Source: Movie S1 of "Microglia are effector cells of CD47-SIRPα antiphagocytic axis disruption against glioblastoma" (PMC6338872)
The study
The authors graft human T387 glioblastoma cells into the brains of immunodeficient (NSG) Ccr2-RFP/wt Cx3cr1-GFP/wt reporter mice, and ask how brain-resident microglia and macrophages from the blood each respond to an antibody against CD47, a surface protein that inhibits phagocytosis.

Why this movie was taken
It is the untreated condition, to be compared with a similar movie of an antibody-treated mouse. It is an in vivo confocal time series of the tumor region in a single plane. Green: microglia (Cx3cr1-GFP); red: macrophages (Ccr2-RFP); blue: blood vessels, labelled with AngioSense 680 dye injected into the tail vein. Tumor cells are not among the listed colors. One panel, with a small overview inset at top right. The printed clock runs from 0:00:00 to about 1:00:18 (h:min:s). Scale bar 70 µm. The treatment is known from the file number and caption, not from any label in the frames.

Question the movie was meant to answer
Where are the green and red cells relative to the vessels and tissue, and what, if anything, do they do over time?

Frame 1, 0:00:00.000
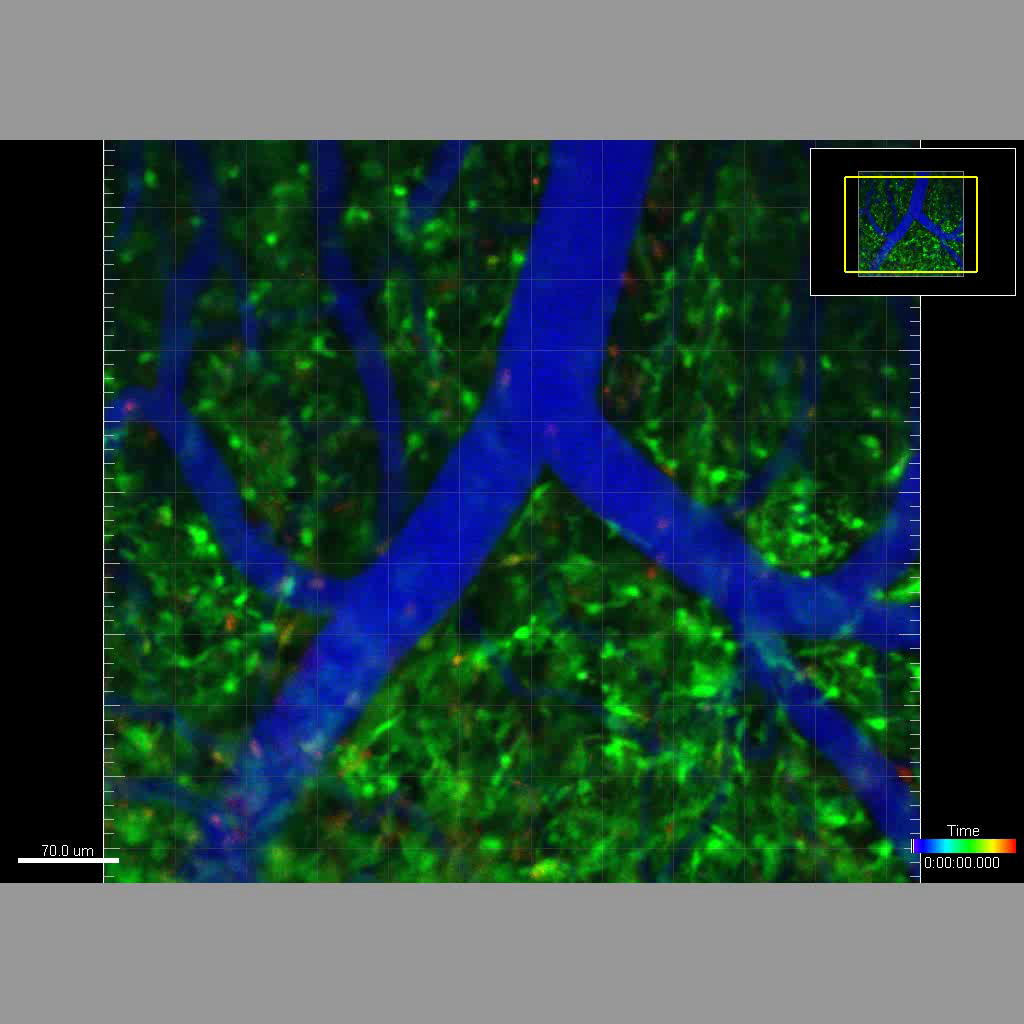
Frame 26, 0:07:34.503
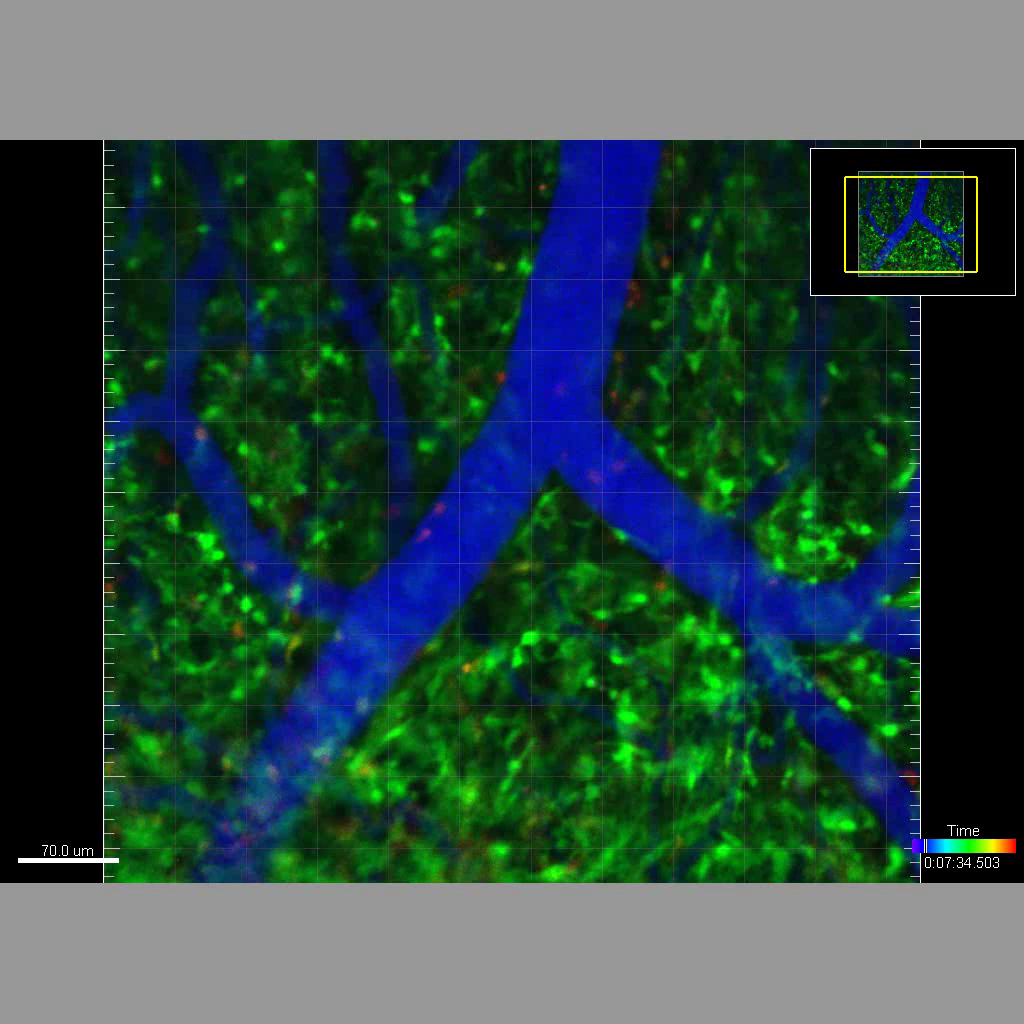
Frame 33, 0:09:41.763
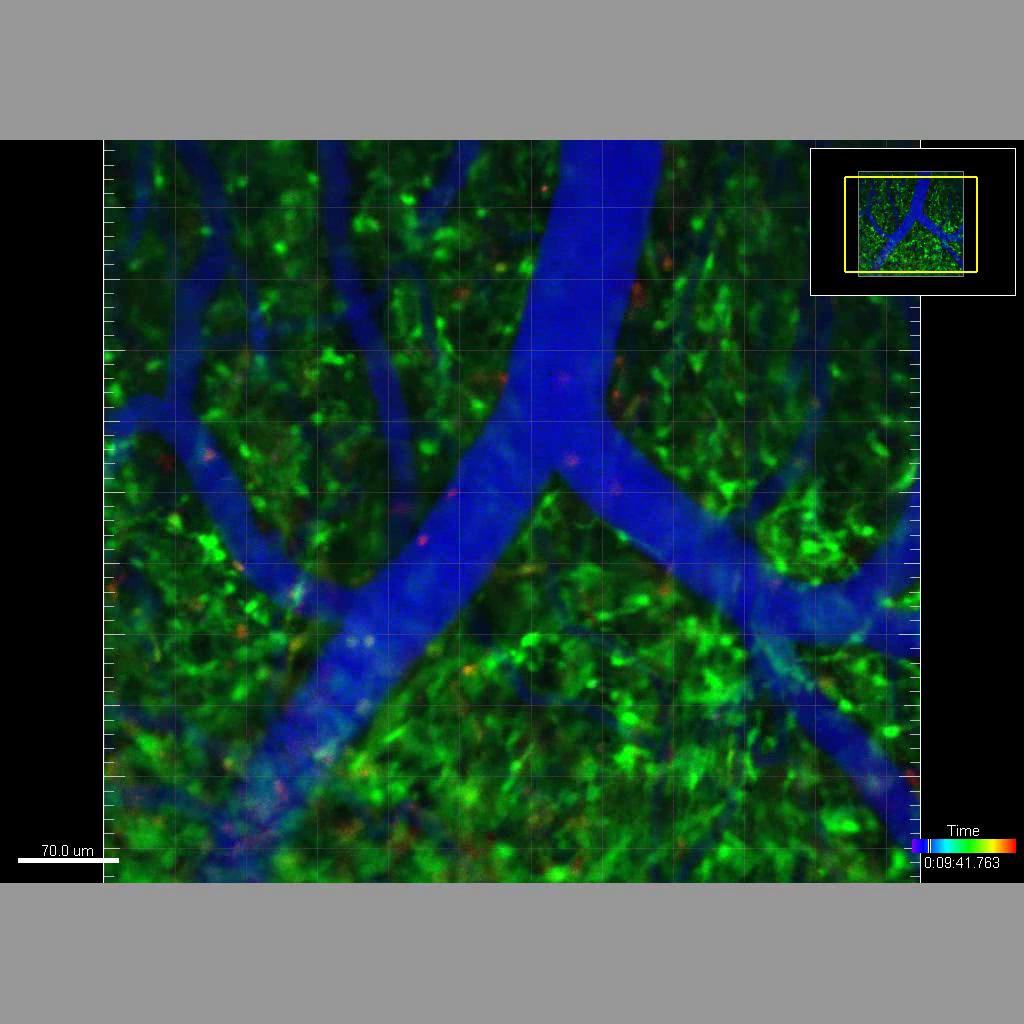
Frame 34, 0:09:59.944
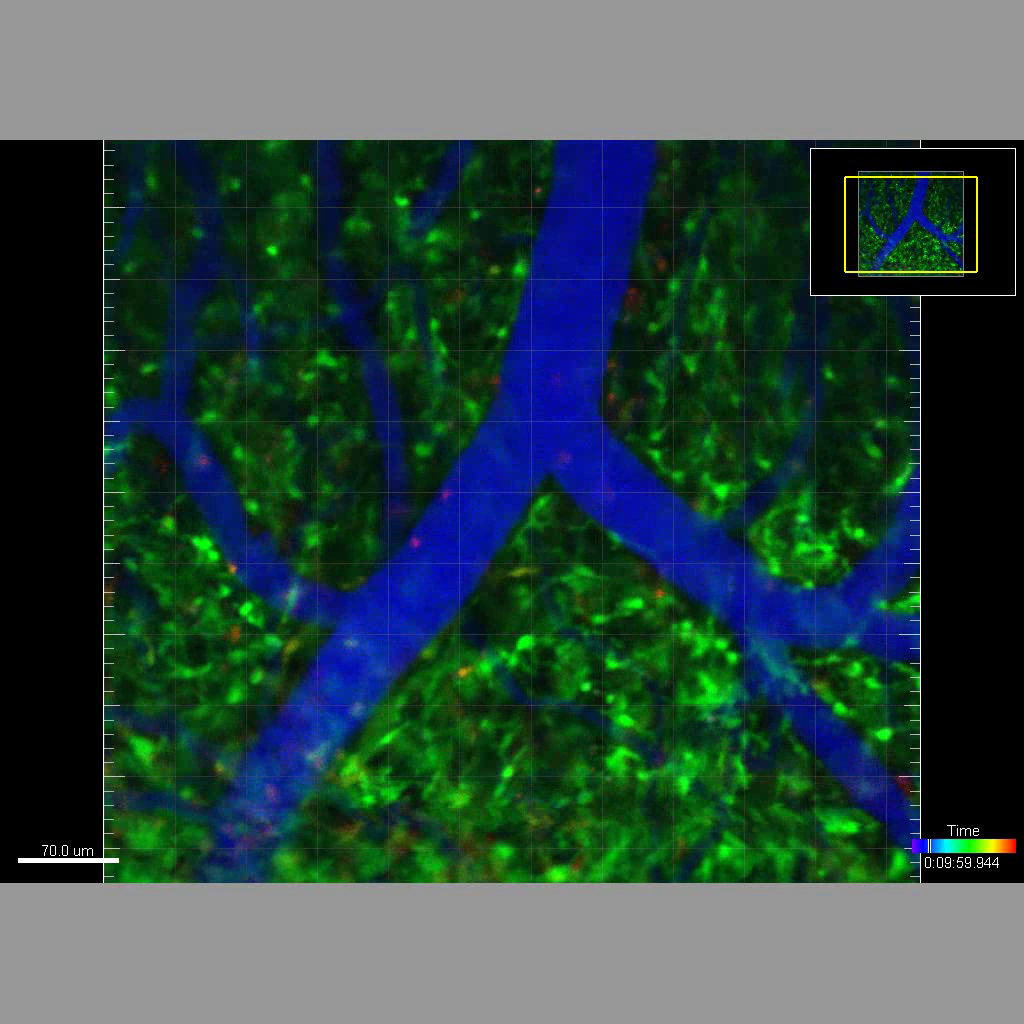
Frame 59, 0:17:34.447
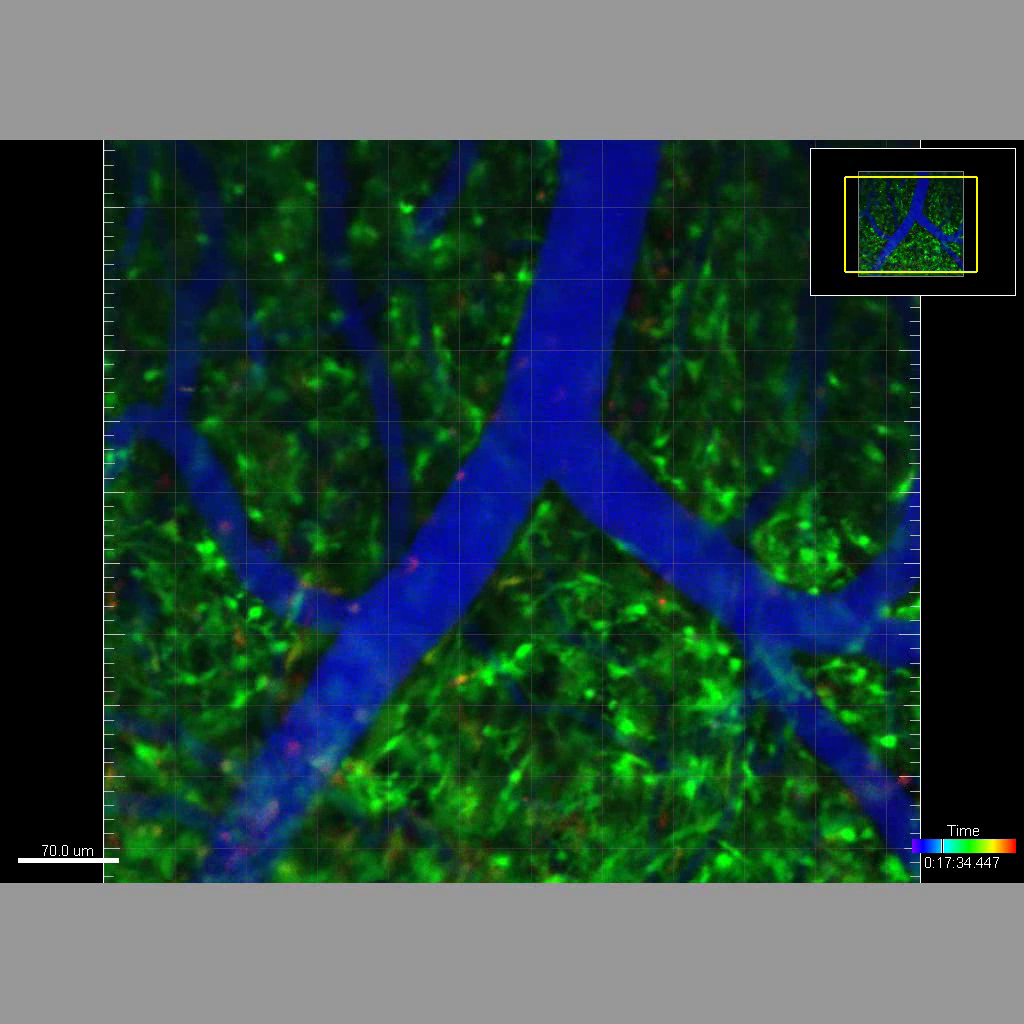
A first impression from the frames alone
Ccr2-RFP cells crawl in opposing directions at similar speeds in vessels of different caliber, and turn back at walls. Seen: RFP cells separate, cross the vessel, reverse and return, mostly at about 5-8 µm/min, both in the narrow side vessel and in the wide limbs and trunk. Established: intravascular patrolling with or against flow is known mainly for non-classical, Ccr2-low monocytes. Inference: similar speed irrespective of route suggests that the cells' own motility, rather than shear, sets the pace, and that Ccr2-RFP-bright cells can patrol large vessels near a tumor. RFP may also persist in cells that have since lost Ccr2, which would make them converted patrollers.

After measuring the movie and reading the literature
Red blood-derived cells crawl along tumor-region vessel walls
In one untreated mouse with a brain tumor, red blood-derived cells creep along large vessels at about 6 µm per minute in both directions, and many of their apparent turns at the vessel edge may simply be cells going round a tube seen in one flat slice.

What cannot be tested comes first: depth, blood flow, monocyte subset and a tumor-free comparison are missing, and each condition has one field.

The crawling is real. In registered frames, 16 of 22 in-vessel red tracks move faster than 3 µm/min, against 1 of 64 in the tissue. The mobile tracks average 5.9 +/- 1.8 µm/min and the longest covers 197 µm. They follow vessels of 26 to 68 µm through branch points. Opposite directions are visible as crossing lines. Median speed is 6.1-6.6 µm/min in all four segments, but single tracks range from 1.8 to 9.4 and some change speed between segments. The similar-speed claim therefore holds for averages, with the side vessel resting on two tracks.

Directions are uneven: 12 of 17 clearly directed tracks go toward the confluence and trunk, which is not significant. In the antibody-treated Movie S2, 93 of 98 tracks, and 20 of 20 long ones, go one way in their vessel. That does not repeat the opposing-direction claim, and it warns against concluding that shear plays no part.

The turns at walls are ambiguous. Sharp turns occur in 3 of 32 windows near the edge and 0 of 68 deep inside. In S1, cells are brightest at the edge in 19 of 20 tracks, and their transverse speed drops near the edge in 7 of 7. A cell circling the wall of a tube, cut by one focal plane near the middle, would do both and would only seem to turn back. Real wall slowing fits the second result too, and S2 does not show the brightness pattern (15 of 37). I favor projection at about 60%.

Luminal position is likely, not shown: red centres lie a median 2.2 µm inside the dye edge, close to or below resolution, and the dye is hardly displaced.

Green content varies widely between crawlers (green/red 0.08 to 1.27). Ccr2-RFP does not separate subsets as antibody does, and in brain vessels of infected double-reporter mice most recruited monocytes were Ly6C-low despite mixed reporters. These may be ordinary patrolling monocytes; classical cells patrolling is not supported.

The source paper does not report this. Text, Figs 1 and 5 and the movie legends mention recruitment and extravasation only. The nearest paper, PMC7062284, already shows crawling in brain venules with and against flow. What remains new is the glioma-region setting and the direction counts in two fields.

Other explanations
R1. Perivascular or meningeal cells crawling on the outside of pial vessels (~22%). For: single thick plane, weak dye displacement, cells sharp at the edge. Against: edge centres inside dye boundary in 18 of 18 track medians; wall-side cells outside are far slower.
R2. Passive slow drag (~4%). For: one-way in S2 (93 of 98). Against: simultaneous opposite directions, pauses and a reversal in S1.
R3. Drift, focus or tracking artefact (~2%). Against: 64 stationary tissue tracks in the same registered frames, median 0.67 µm/min; crossings occur before the focus step at frame 128.
R4. True contact turning at walls (~35% for most edge turns). For: turns concentrate within 4 µm of the edge (3 of 32 vs 0 of 68); S2 brightness lacks the cylinder pattern. Against: S1 brightness and transverse speed.
R5. Ccr2-positive lymphoid cells (<5%): T, B and NK cells are absent in NSG mice.

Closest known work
PMC7062284 (opened), nearest: intravital imaging of brain venules; Cx3cr1-GFP cells crawl in naive brain and can go against flow; in Cx3cr1-GFP Ccr2-RFP mice, cells recruited after Cryptococcus have various levels of both reporters and most are Ly6C-low. Same: organ, reporters, luminal crawling, direction with respect to flow free. Differs: infection, not glioma; no direction statistics in passages read.
PMC5742122 (opened): review; patrolling about 9 (kidney venules), 17 (dermal), 36 µm/min (carotid); hairpins; downstream bias only in arteries.
PMC8485030 (opened): review; patrolling in brain and near tumor cells; large-vessel crawling with the flow, without hairpins.
PMC11119841 (opened): Ccr2-RFP signal does not separate monocyte subsets as antibody does.
PMC4872227 (opened): GBM, LysM-EGFP cells in tumor vessels; passages read give tissue speeds, not intravascular direction.
PMC8421302 (opened): Ccr2-RFP cells converting in stroke. PMC5332504, PMC4102563: search results only.
Left as new: crawling Ccr2-RFP cells in vessels of 26-68 µm in a glioma-region field, with directions measured.

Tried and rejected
Drift as cause. Dye displacement as proof of luminal position: too small to decide. Focus-step test for which wall: one usable cell (162, LoG 63 during vs 25 after). Extravasation of cell 88 (frames 102-126): reaches the wall, fades back into the lumen outline; a separate red cell appears outside; no crossing shown. Constant red-to-green bleed-through: ratio varies 16-fold, so not a sole cause. Cylinder brightness test in S2: not reproduced, 15 of 37. S2 track fragments: max simultaneous 9, 16, 4, 3 in four regions, so 98 tracks are fewer independent cells and the a check p values are optimistic. Identity in touching pair 88/82 is unreliable.

